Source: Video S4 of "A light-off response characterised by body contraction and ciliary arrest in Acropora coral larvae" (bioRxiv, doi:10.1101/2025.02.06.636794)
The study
The authors test how planula larvae of the reef-building coral Acropora millepora, which have no eyes, behave when light is suddenly dimmed. They track free-swimming larvae, and film tethered larvae to examine body shape, water flow and cilia.

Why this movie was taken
To look directly at the ectodermal locomotor cilia of one larva (larva #1, 5 days post fertilisation, untreated, previously light-adapted). It is held on a suction micropipette; the aboral (anterior) end is in view. Differential interference contrast, 40x objective, 22 °C, no fluorescent marker. The black area is the opaque larval body; cilia project about 20 µm from its edge, and only part of the edge is in focus. Recorded at 500 fps, compressed to 25 fps, played in real time; clock in seconds, 0 to about 127.7 s. Label WL = bright white light; RL = dim red light (>600 nm), from 33.4 s, with camera gain raised 4.5x to compensate. Scale bar 50 µm.

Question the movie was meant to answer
What do the cilia do before and after the change in light, when, and is it the same all along the visible edge?

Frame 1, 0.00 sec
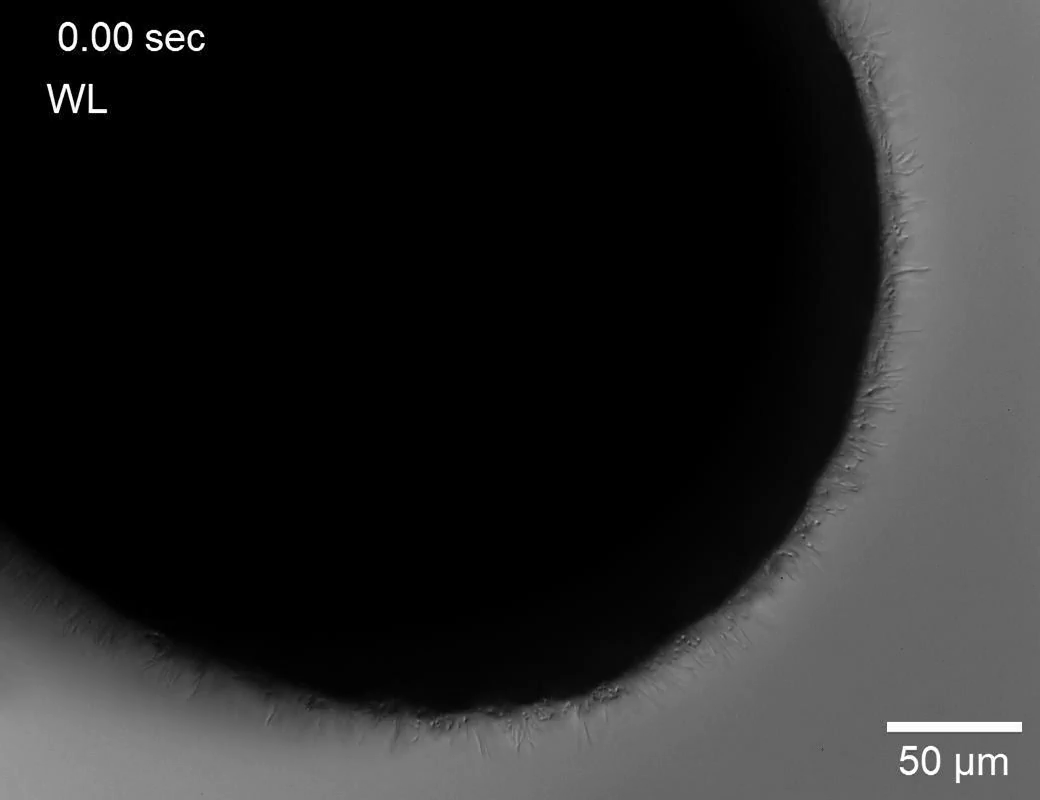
The larva is a swimming epithelium: its ectoderm is made largely of columnar cells that, in coral planulae generally, each carry one motile cilium. Dynein motors slide the microtubules of each cilium to bend it through a power stroke and a recovery stroke. Neighbouring cilia beat slightly out of phase, as metachronal waves, and push water toward the oral end so that a free planula swims aboral end first. Here the pipette holds the body, so ciliary work moves water instead of the larva. With no eyes, any light response must begin in photoreceptive cells or molecules elsewhere, perhaps opsins in ectodermal sensory cells, and reach the cilia through nerves, neighbouring cells or within the ciliated cells themselves. The coming drop from bright white to dim red light tests whether that signal changes beating, and whether all regions obey it together.

Now, light-adapted in white light, the aboral ectoderm carries cilia all along its visible margin. Neighbours differ in posture: some stand nearly straight out, others are bent or lie close to the surface, in small fanned groups. This mix is what cilia caught at different phases of an active beat would show, so they are probably beating, but one frame cannot prove motion or give its frequency or direction.

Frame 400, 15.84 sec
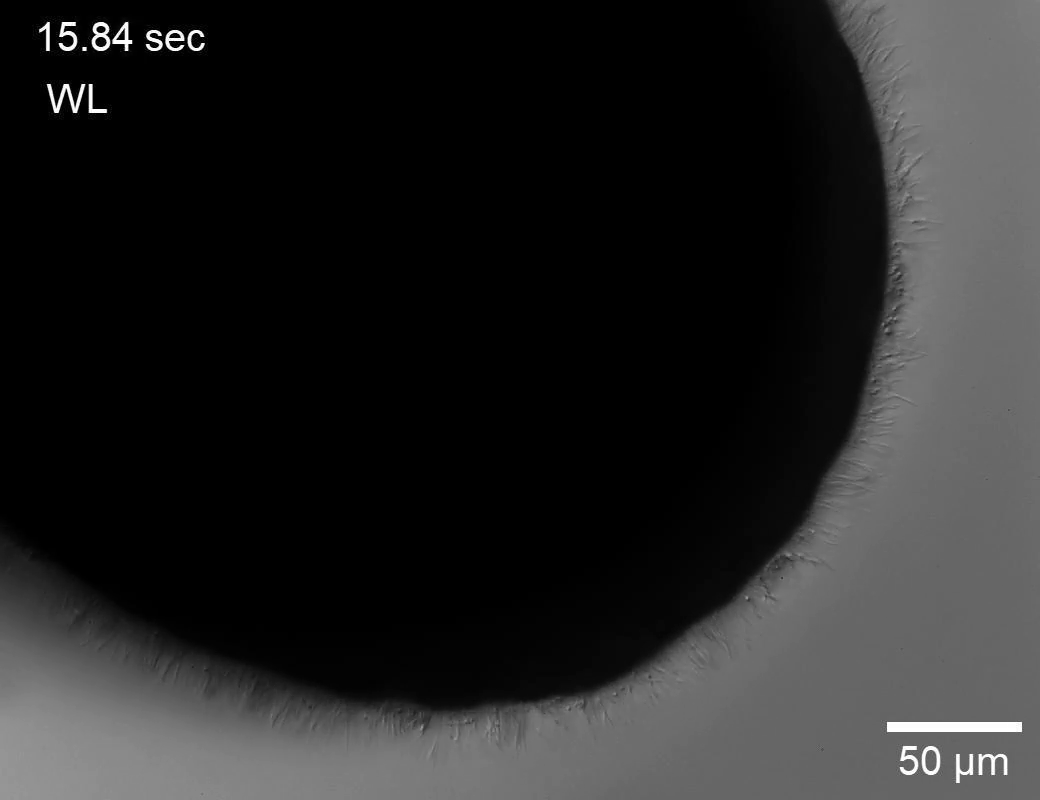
In steady white light, the ectodermal cilia keep beating. This supports the earlier guess: along the same stretch of flank, cilia that lie low at one moment stand out at another, and the low-lying patches turn up in different places. Such regional grouping fits metachronal coordination, in which neighbours pass through the power and recovery strokes slightly out of step. The views are too far apart to give wave direction or beat frequency.

From about 12 to 14 s, nearly all cilia in focus stand outward like a brush, on the flank and on the curve that leads to the lower margin. On most of the flank, however, individual cilia still change position between views a quarter of a second apart, so they are mostly still moving and the brush is not in itself a stop. It may be a change in the stroke, or a favourable alignment of phases. By 15.84 s low-lying, mixed patches are back. The body outline shifts only slightly, perhaps from small contractions or movement on the pipette. Mixed, changing postures, with occasional erect stretches, are therefore the baseline for judging the dimming response, and posture must be told apart from stillness.

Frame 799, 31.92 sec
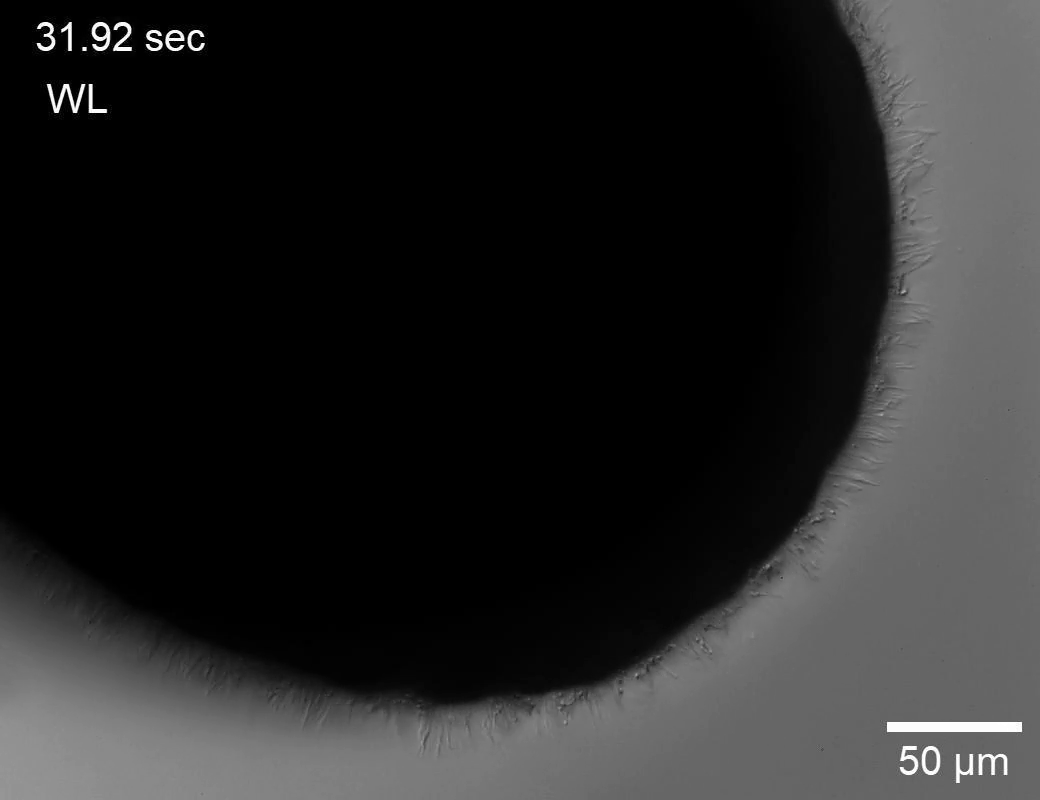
The light-adapted ectoderm is still beating its cilia under unchanged white light, with no lasting change along the visible margin. Low-lying and outstretched groups keep trading places on the flank. From about 23.5 to 28 s, much of its lower part again stands out like a brush, while cilia on the neighbouring curve of the margin stay mixed and low. By 31.92 s, low, bent cilia are back among the erect ones on the flank.

This brush differs from the one at 13 s: many of its cilia roughly keep their positions between views a quarter of a second apart. A local slowing or partial pause is therefore likelier than passing phases of the metachronal cycle, which would be expected to change within a few beats. It is regional and reversible, so this epithelium can hold back beating in one stretch without any light cue. With the light steady, photoreceptive cells are probably adapted and sending the cilia no new signal. Just before dimming, then, a real response would have to be more widespread, or more complete, than these local fluctuations.

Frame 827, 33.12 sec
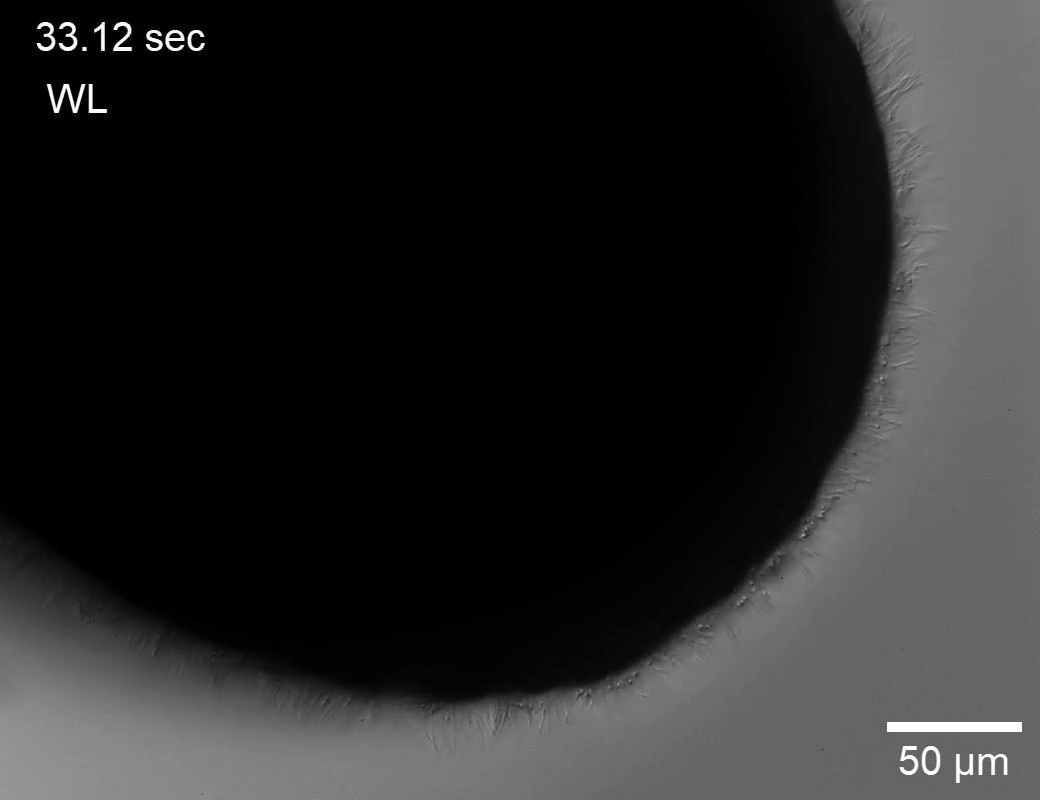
In the last moments of white light, the ectodermal cilia keep beating, with no sign of a change before the cue. At views only about a quarter of a second apart, cilia along both the flank and the lower margin take up new postures each time, and no stretch holds one posture throughout. A pause lasting most of this second is therefore unlikely in the parts in focus. The sampling is still too coarse to give beat frequency or wave direction.

On the curve between flank and lower margin, the cilia stay mostly low and bent, as bright dots and short segments near the cell surface, while many on the upper flank reach outward. Since the curve stood erect together with the flank around 13 s, viewing angle alone is unlikely to explain its low cilia; they probably reflect how that region is beating at this moment. This active, uneven margin is the final baseline: if dimming acts on the cilia, posture turnover should change beyond this.

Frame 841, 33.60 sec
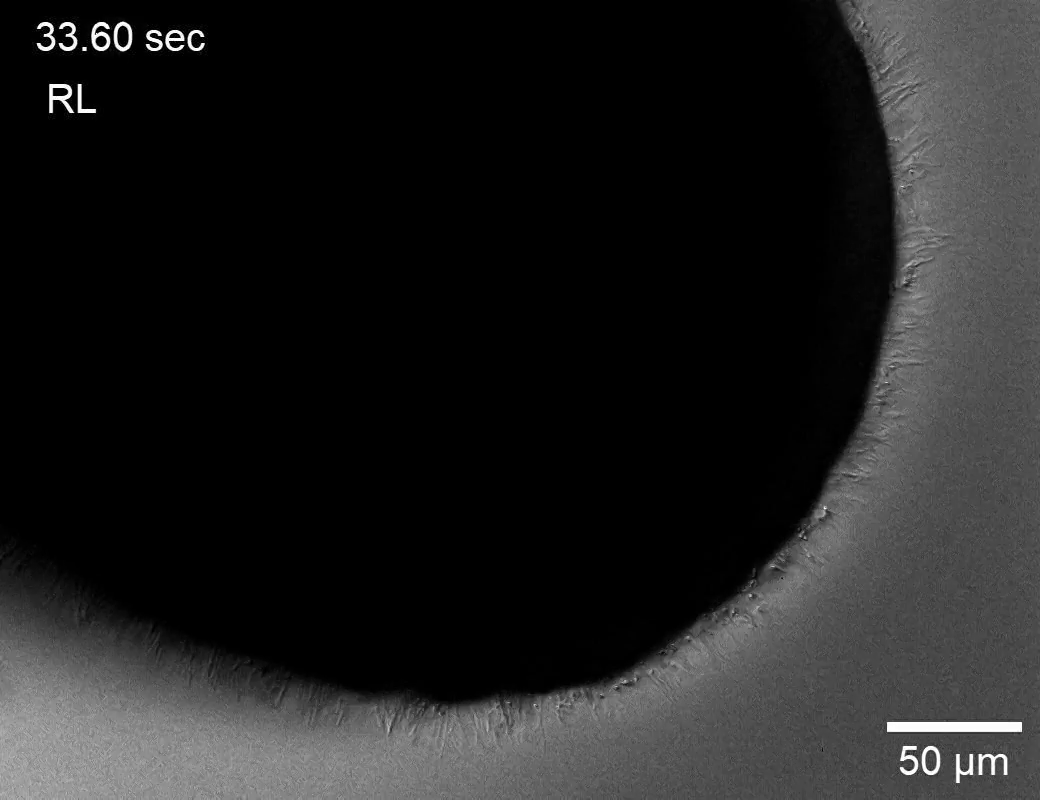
The larva has just lost its bright white light, but its cilia show no clear response yet. The field is already darker at 33.36 s, so the light began to fall slightly before the label changes, between 33.12 and 33.36 s, putting the current view about 0.25 to 0.5 s into dimming. Cilia on the flank and lower margin have taken up new postures since 33.12 s, and those on the curve between them remain low and bent. This is the same uneven margin as before, with no shared posture and no change in body outline. Cilia look crisper, but the raised camera gain could produce that without any change in beating.

Photopigments that absorb mainly shorter wavelengths would now be much less stimulated. Larvae of this species express several opsins; three of them peak near 470 nm, and two raise cAMP in light when tested in cultured cells [PMC9884665]. If such opsins act here, dim red light should let cAMP fall, and the change must then reach the axonemes, directly or through calcium. A delay is therefore plausible, but a single view in red light cannot rule out an early change in beat frequency or the start of an arrest.

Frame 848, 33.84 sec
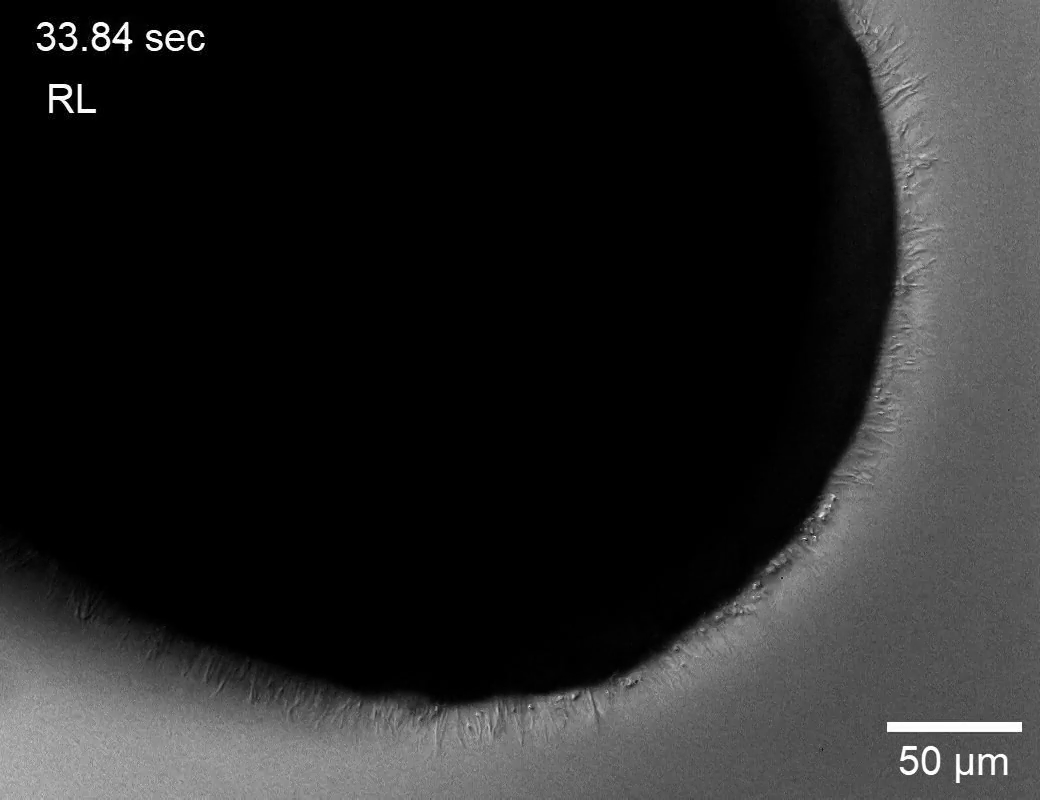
About 0.45 s after the switch to red light, the ectodermal cilia are still moving and show no clear dimming response. Over this quarter second, cilia on the flank regroup: outstretched tufts near its widest point break up or change their bend, and others stand out just above. Cilia along the lower margin also take up new postures. An arrest already complete at 33.60 s would have left these cilia where they were, so that possibility is now unlikely for the stretches in focus. Those on the curve remain low and bent, as they were in white light.

This turnover matches the white-light baseline, with no shared posture spreading along the margin. Either the signal from the photoreceptive cells has not yet reached the axonemes, or its effect is still too small to show. A modest change in beat frequency, or slowing that began within this interval, could be missed at this sampling. The brighter background probably reflects camera gain or lamp settling, not the larva.

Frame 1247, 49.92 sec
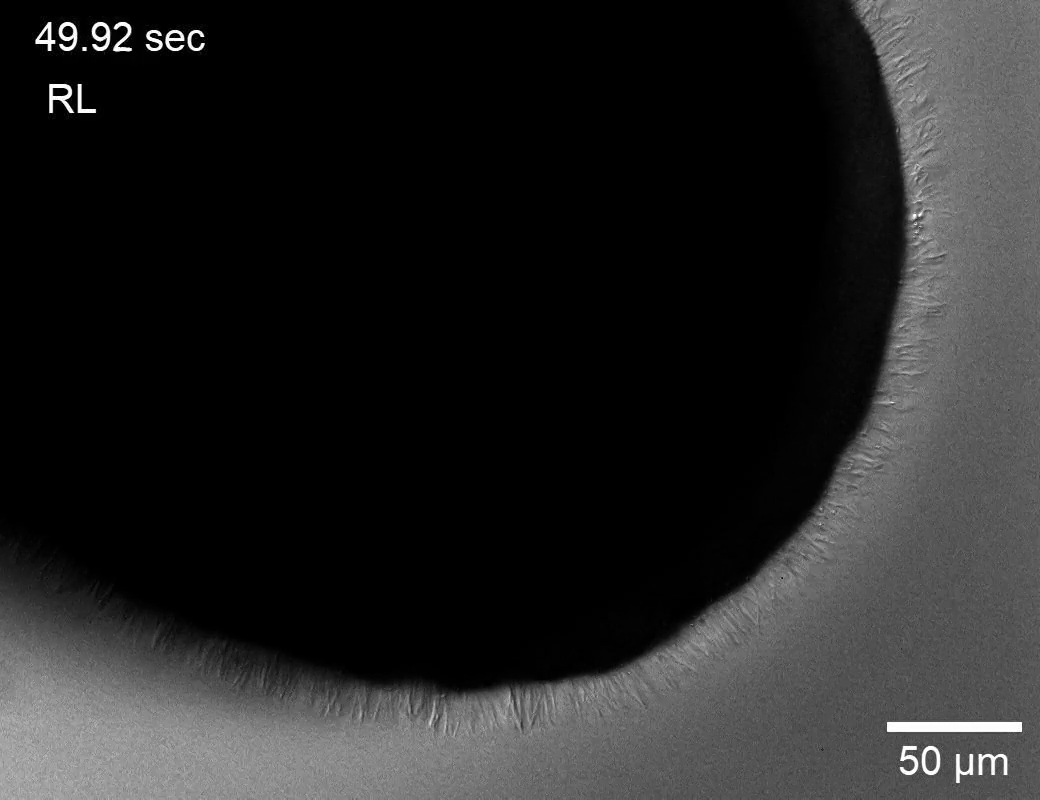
The larva's cilia now stop beating in response to dimming. Low, bent cilia vanish from the curve at about 37.0 s and from the lower flank and lower margin at about 37.2 s. Around the flank's widest point they go only by about 38.2 s. Almost the whole visible edge is left with an erect brush. From about 38 to 43 s individual cilia keep their positions between views a quarter of a second apart, along most of the edge, which they did not do just before. This is therefore arrest, or something very close to it, near one phase of the beat. It exceeds the white-light episodes in extent and stillness.

The delay of roughly 4 s, and the lag of about 1 s along the flank, would fit slow phototransduction or a relayed signal better than a fast nerve impulse alone. Loss of light-driven cAMP, a rise in calcium, or both could act at the axoneme: in the tunicate Ciona, arrests depend on calcium and raised cAMP restarts the cilia [PMC7017327].

The hold then loosens. After about 44 s, cilia on the flank and upper curve stay erect but keep their positions less well, so weak movement has probably returned, and a bent group appears at the flank's widest point from about 48.7 s. The lower margin stays the most still. The body outline has shifted slightly, continuing a drift that began in white light.

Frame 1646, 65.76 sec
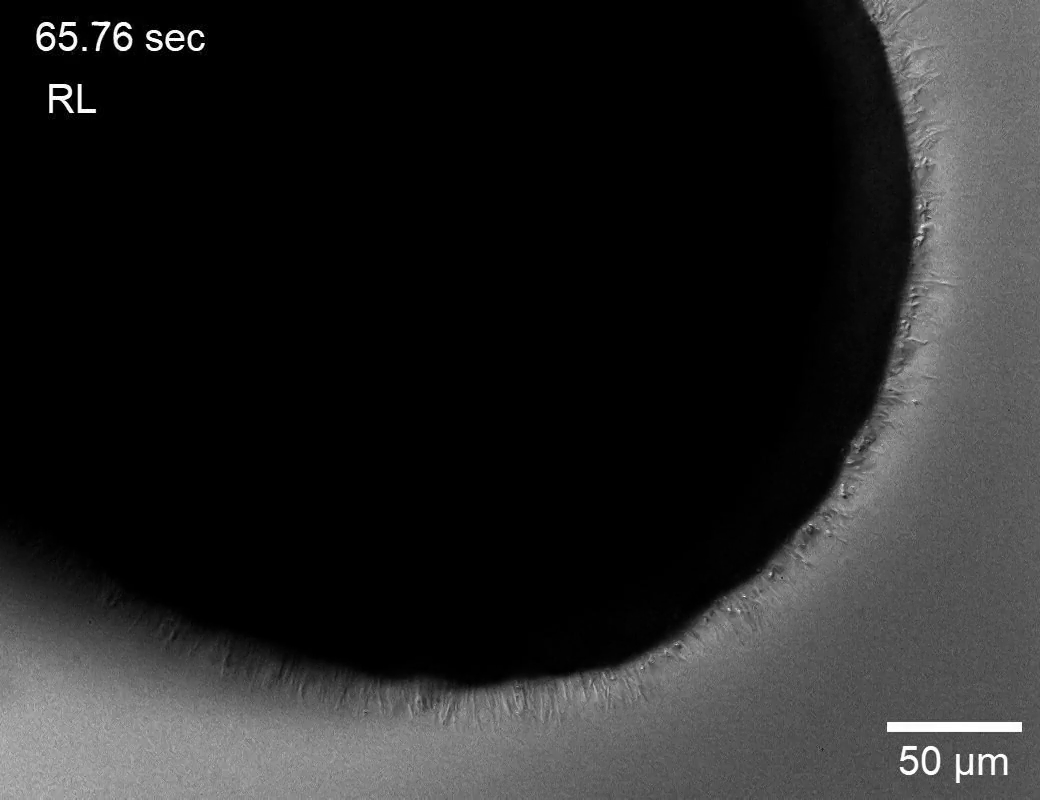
The ciliary arrest now breaks up by region, though the light is still dim. Bent cilia, so far confined to the flank's widest point, appear over the rest of the flank and the upper curve at about 51.6 s. From then on cilia there change position between views a quarter of a second apart, so beating has resumed about 18 s after dimming. By 63 to 65.8 s low, bent groups line much of the flank and curve, among a few outstretched cilia, much as in white light.

The lower margin does not follow. Its cilia stay erect, and many of the same tufts hold their positions until about 60 s, so they remain largely arrested. From about 61 s they hold less well, without going low, which suggests weak or partial movement, although slow body drift makes this harder to judge.

Neighbouring parts of one ectoderm thus sit in opposite states under the same light. The flank may be adapting faster, with calcium or cyclic nucleotides near its axonemes returning toward baseline first, or it may have been less strongly inhibited from the start. Its earlier loosening, while the margin held, fits either.

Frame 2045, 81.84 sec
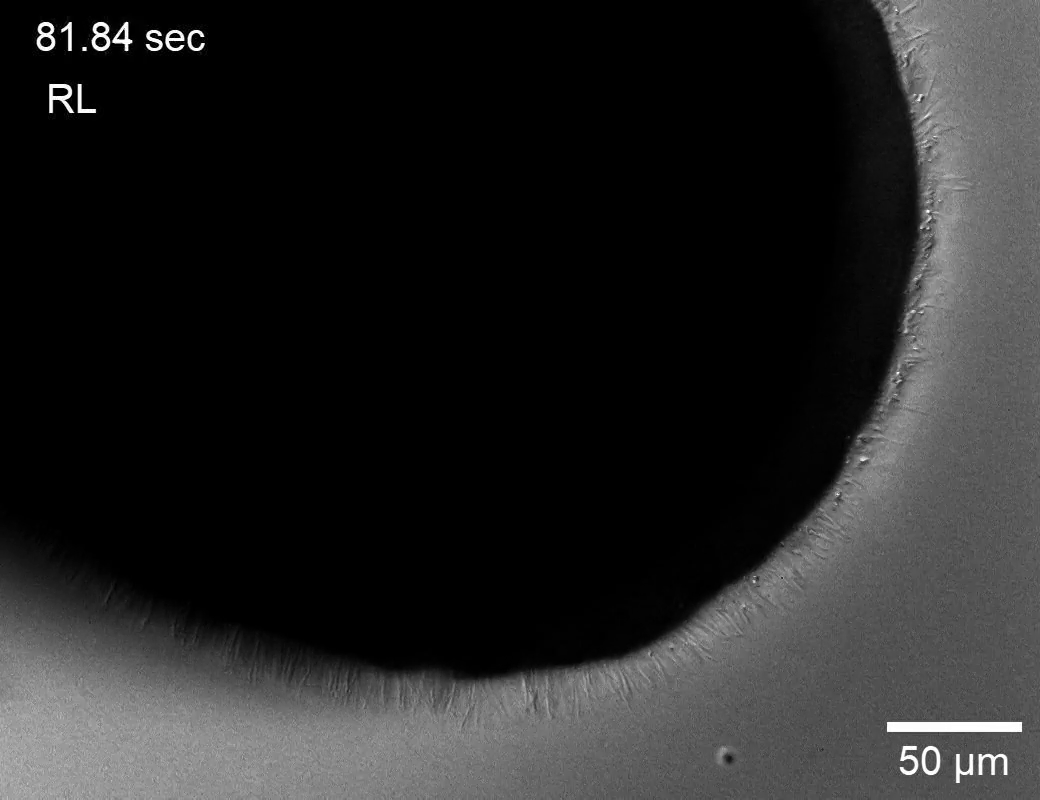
The ectoderm is now split between a beating flank and a mostly arrested lower margin, and the border between them moves along the curve. Flank cilia keep changing position, with low, bent groups throughout, so beating there has resumed. At about 66 to 68 s bent groups spread across the curve and onto the adjoining lower margin, a brief bout of beating that soon ends. The curve then goes the other way: most of its cilia stand outward by about 74 s beside the lower margin, and from about 78 to 82 s those on the lower curve and lower margin hold the same positions between views a quarter of a second apart. On the upper curve, next to the flank, some bent cilia remain.

Intermittent bouts of beating and arrest therefore describe the curve better than a single recovery. Signals such as calcium or cAMP may be hovering near the threshold for inhibition there, while flank cells stay on the beating side of it and lower-margin cells mostly on the arrested side. Spontaneous regional pausing is an alternative, since the flank showed brief brush episodes before dimming. The lower margin's own lapses, near 67 s and again near 72 s, show that its arrest is not locked.

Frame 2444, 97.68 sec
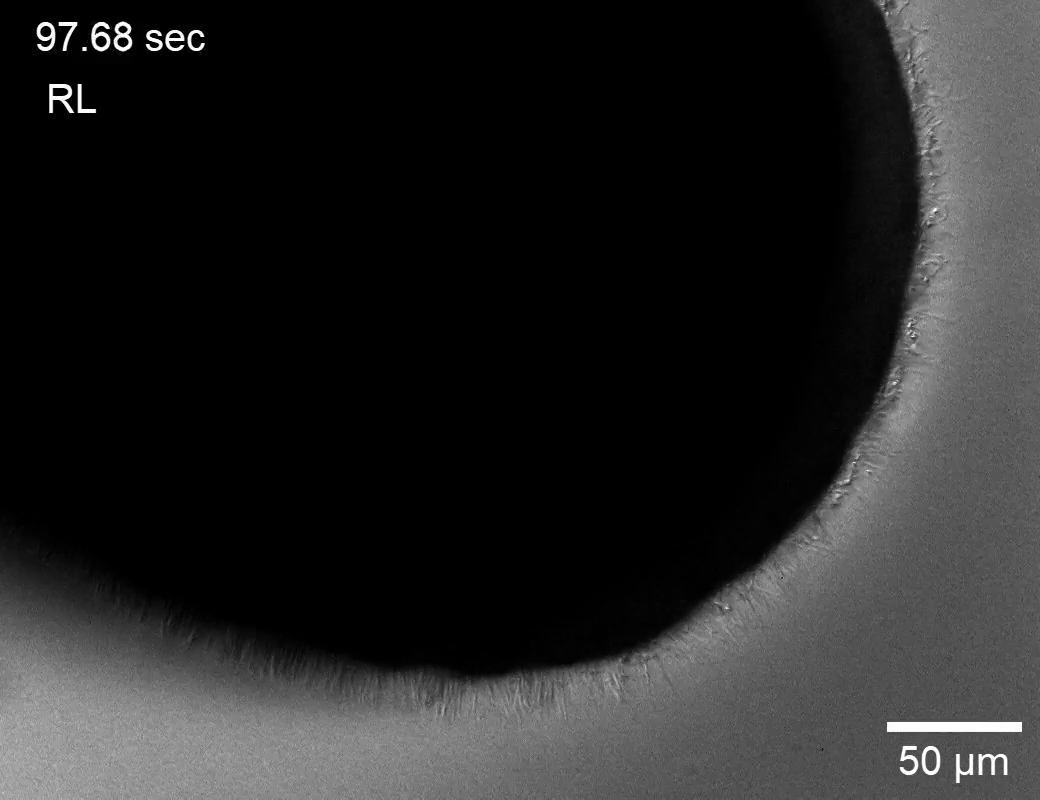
The ectoderm goes through a second widespread arrest in unchanged dim light, but most of the flank stays out of it. From about 83 to 87.5 s low groups are back on the curve, and cilia there and on the adjoining lower margin hold their positions less well. At about 88 s, within roughly a second, cilia from the lowest flank through the curve to the lower margin become erect together, and they hold still until about 92.5 s. On the rest of the flank the bent groups only thin out briefly, near 89.5 s, and are back by 90 s; cilia there keep changing position, so they are still beating.

From about 93 s the hold loosens. By 95 to 97 s bent cilia are back on the curve, and even the lower margin, though still mostly erect, keeps its positions less well.

Some 240 µm of edge stopping almost at once suggests a shared nervous, calcium or diffusible signal, rather than coincident local pauses. Its edge on the lower flank suggests that cells beyond it receive less of that signal or respond less to it. With no new light cue, this episode may be a lingering effect of dimming or spontaneous.

